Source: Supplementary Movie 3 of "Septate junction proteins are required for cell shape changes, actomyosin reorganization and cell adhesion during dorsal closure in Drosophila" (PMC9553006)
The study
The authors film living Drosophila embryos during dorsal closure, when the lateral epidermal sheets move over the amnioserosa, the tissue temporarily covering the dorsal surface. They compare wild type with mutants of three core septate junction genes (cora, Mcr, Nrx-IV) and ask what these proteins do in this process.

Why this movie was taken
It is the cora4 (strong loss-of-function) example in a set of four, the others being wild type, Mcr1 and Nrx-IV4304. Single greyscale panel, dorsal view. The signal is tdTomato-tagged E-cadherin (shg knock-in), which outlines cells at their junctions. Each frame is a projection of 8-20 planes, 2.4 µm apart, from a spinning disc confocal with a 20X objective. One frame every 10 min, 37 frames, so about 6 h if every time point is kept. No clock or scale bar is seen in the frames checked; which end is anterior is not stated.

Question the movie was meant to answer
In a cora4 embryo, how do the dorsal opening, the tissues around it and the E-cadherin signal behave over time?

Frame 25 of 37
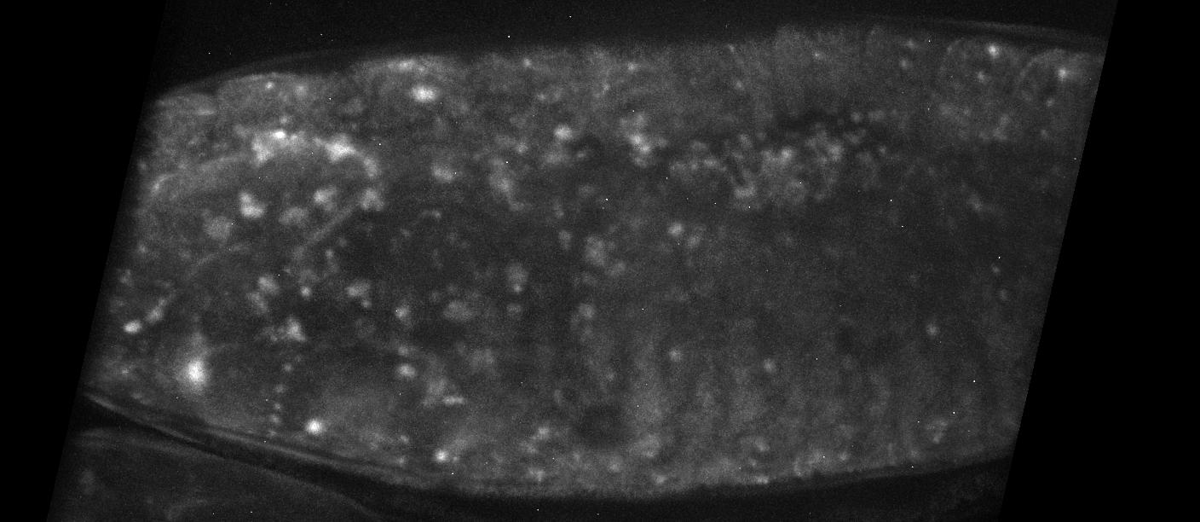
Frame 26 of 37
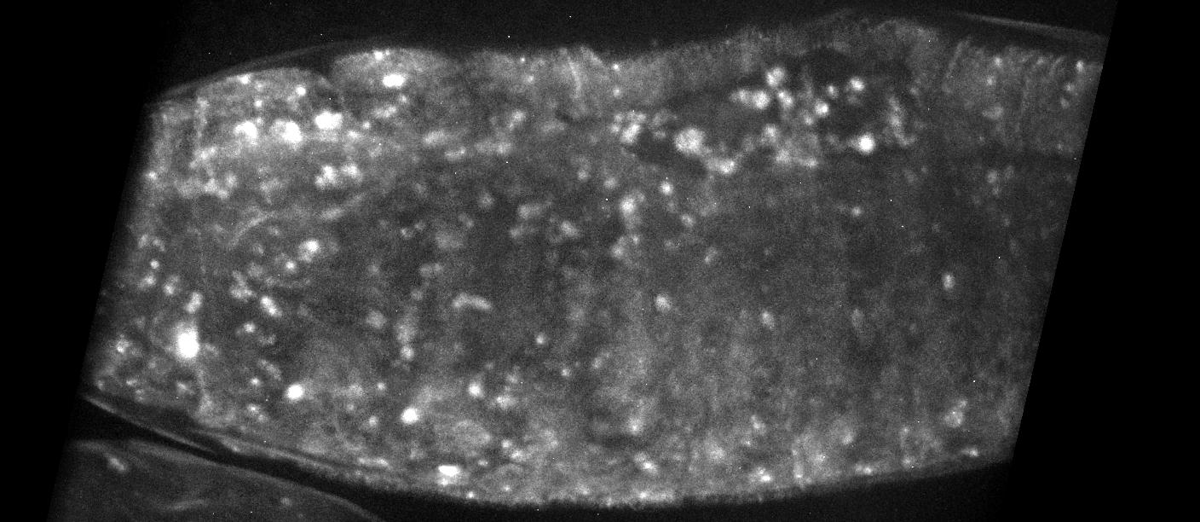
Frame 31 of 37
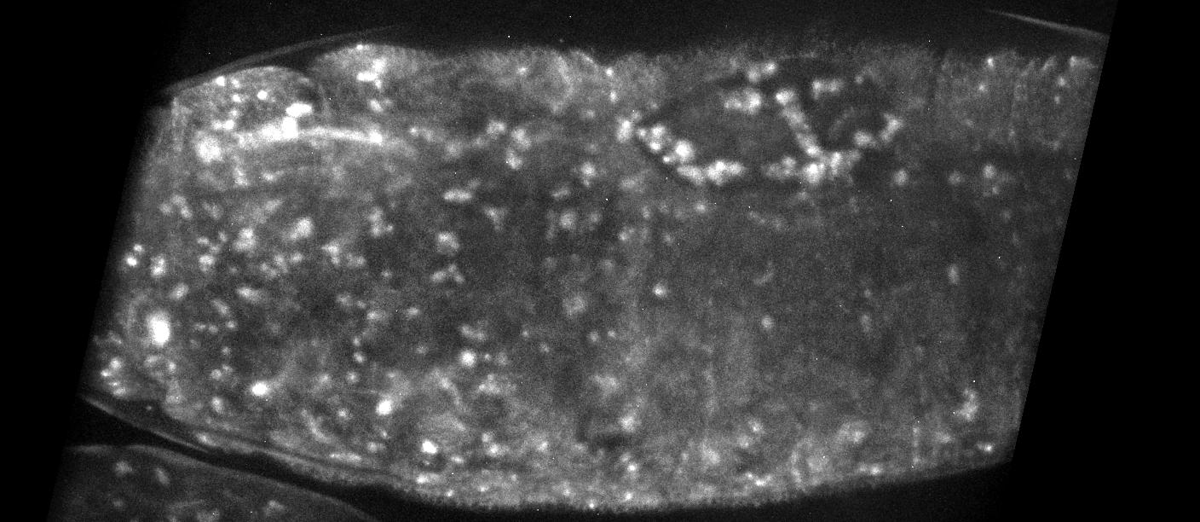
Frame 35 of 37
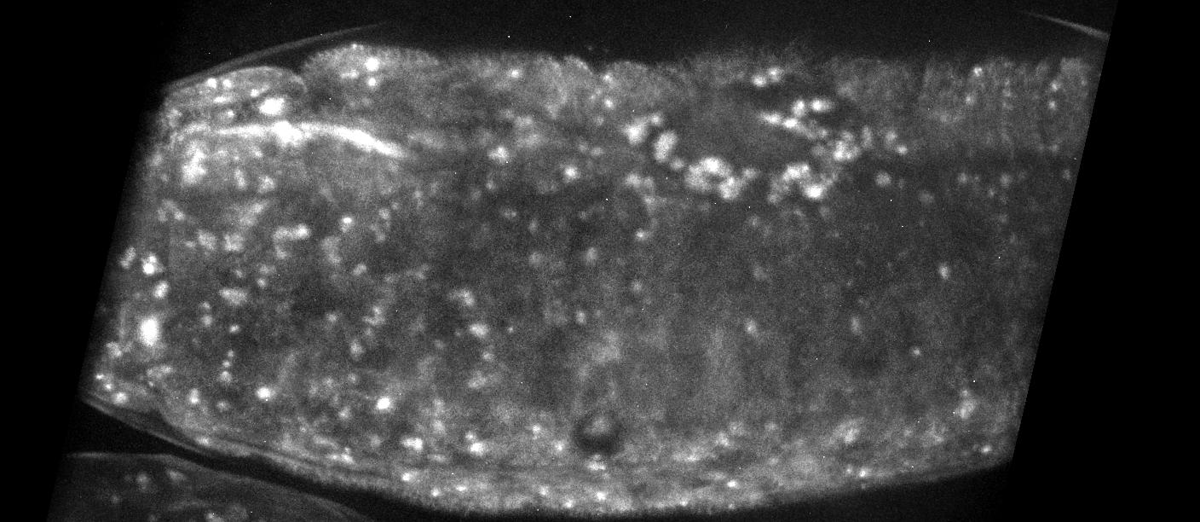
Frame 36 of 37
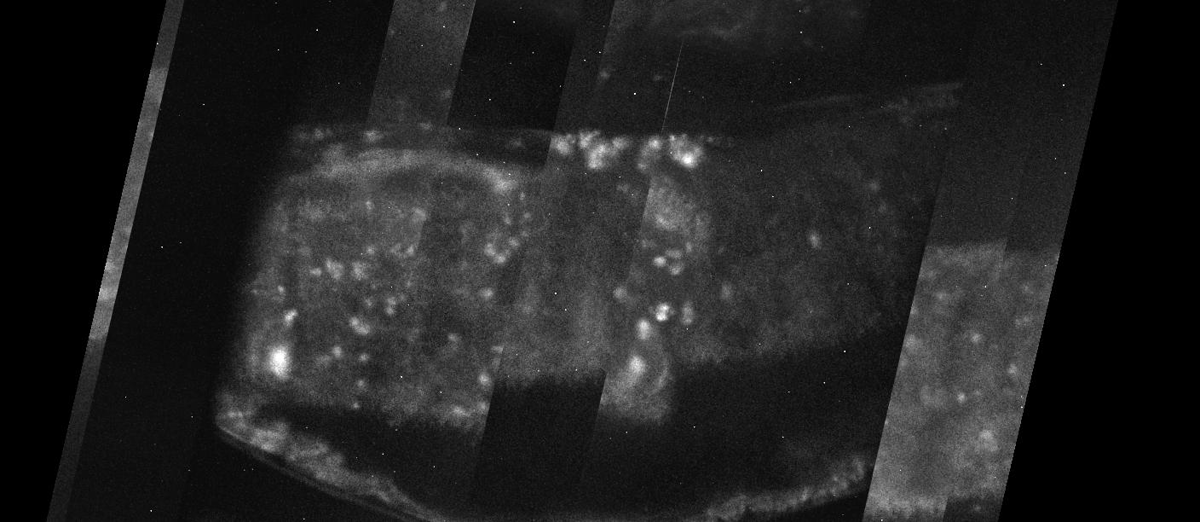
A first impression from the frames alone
Bright bodies assemble into a ring with a cross-chain, lose the chain, then line up again at another angle. Seen: scattered E-cadherin-bright bodies become a beaded rim around two dim lobes with a chain between them (frames 28-31). The chain breaks up by frames 32-33, bodies line up again at a shallower angle in 34-35, and beads merge into larger clumps while the lobe centres stay nearly empty. Known: Drosophila macrophages engulf amnioserosa debris and gather at wounds. Inference: mobile phagocytes carrying E-cadherin-tdTomato debris are patrolling the edges of exposed gut or yolk, so the chain is unlikely to be a fixed gut groove. Dead fragments jostled by gut movement remain possible.

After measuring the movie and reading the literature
Bright bodies edge a torn pocket as it closes
In one fly embryo whose back tore open during closure, glowing cell-sized bodies edge the opening, and a line of them tilts in step with the edge of a dark gap that is shrinking beneath them.

What cannot be tested comes first: nothing in these movies labels macrophages, gut or yolk, and frames are about ten minutes apart. Who the bodies are, and whether they crawl, stays open. The chain is seen in one embryo.

During dorsal closure the amnioserosa is covered by epidermis and dies; macrophages clear remains (established knowledge). In this cora4 embryo an oval pocket lies, from frame 26, where the amnioserosa remnant had been, edged by bright bodies.

The first reader's description is mostly right. A rim with a cross-chain is clear in frames 28-31, the chain falls apart in 32-33, and a shallower line appears in 34-35 and remains in 37. It turns from about 65 to about 20 degrees, with some dependence on threshold. Two parts fail. Beads do not measurably merge. Their assembly is hidden, because brightness jumps by almost half between frames 25 and 26.

Why does the line turn? In 6 of 6 measured frames it divides a brighter lobe from a dark space that shrinks. Measured with beads masked, the edge between them turns from 50-65 to 20 degrees over frames 29-35, and exists in 32-33 when the chain does not. That favours bodies lying along a tilting margin. The support is moderate. Only 3 of 6 frames beat random segments at p<0.05, contrast barely depends on angle, a second window shows a smaller turn, and frame 37 disagrees in one window. A test over all beads was weak. I put this reading at 65%.

So the reader was probably right that this is no fixed groove, but patrolling is not shown: ring beads move no more irregularly than beads elsewhere in the embryo.

Macrophages are plausible. Similar bodies are scattered in wild type, and a rim surrounds the anterior opening in the single Nrx-IV movie. Dead amnioserosa pieces could look the same; a crumbs study left that question open. Recruitment of macrophages to wounds is known, and in pupal wing does not need Cora or Nrx-IV.

The source paper prints this embryo in Fig 5B, with a star marking a tear by the pocket in the still that matches frame 26, and reports tears in all three mutants. I found no passage on the bodies; Figs 2, 4 and 6 do not show the pocket.

Verdict: a real, small, undiscussed detail of a reported tear. A macrophage marker at one-minute intervals would decide it.

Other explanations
1. Actively patrolling phagocytes choosing new edges (25%). For: best-affine residuals 4.2-9.1 px in the ring against 1.7-4.7 px for epidermal spots, so beads do not move as one simple sheet. Against: beads in the anterior give 4.9-7.3 px, so nothing is special to the ring; uneven gut movement would do the same; no marker.
2. Dead amnioserosa fragments carried passively (35%, may be mixed with macrophages). For: beads occupy the place of the remnant of frames 22-25. Against: similar bodies lie far from the remnant and in wild type.
3. Fixed gut groove (15%). For: the chain's centroid barely moves and the alternative window turns only about 35 to 15 deg. Against: main-window step and chain both turn by about 40 deg.
4. Chance arrangement of beads, unrelated to the margin (15%). For: random segments match the contrast at p>0.05 in 3 of 6 frames.
5. Imaging artefact: under 5% for ring and tilt, which persist over many frames; about 60% that the abrupt onset at frame 26 is an acquisition or display change.

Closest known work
Nearest opened: PMC9553006 (passages, figures): same embryo and tear. Left as new: the bodies outlining the pocket and the tilting line, in one embryo. PMC4718732 (passages opened): crumbs mutant with detaching amnioserosa; loose cells 'may be AS cells or haemocytes', not determined; cites Bardet 2008 (not opened) for hemocytes with engulfed debris. Same ambiguity, different gene, no ring in the passages read. PMC12254109 (passages opened): macrophage recruitment to laser wounds needs Mcr, and is unaffected by cora or Nrx-IV knockdown in pupal wing; different stage, no spontaneous tear. PMC7262594 (passages opened): embryonic macrophages engulf corpses. PMC12402285 (opened): no match for hemocyte or macrophage. PMC3629559 (abstract opening only): inflammatory cells reach embryonic wounds within minutes.

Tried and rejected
Bead merging: no trend. Bead-on-edge test: p<0.05 in 3 of 10 frames, negative in 4 of 4 Nrx-IV frames where a rim is obvious by eye, so it lacks power. Affine matching: ring beads no more irregular than anterior ones. Whole dark-region edge slope mixed upper and side edges (its values, 21-56 deg, do not follow the chain closely) and was dropped. Random-segment and rotation nulls: contrast unusual in 3 of 6 frames and not angle-specific. Other elongated bead clusters: upper quarter in the pocket also reach contrast 0.21-0.27 (n=24), so a step is not unique to the chain; anterior clusters median 0.06, upper quartile 0.14 (n=38). Literature searches gave no direct match.

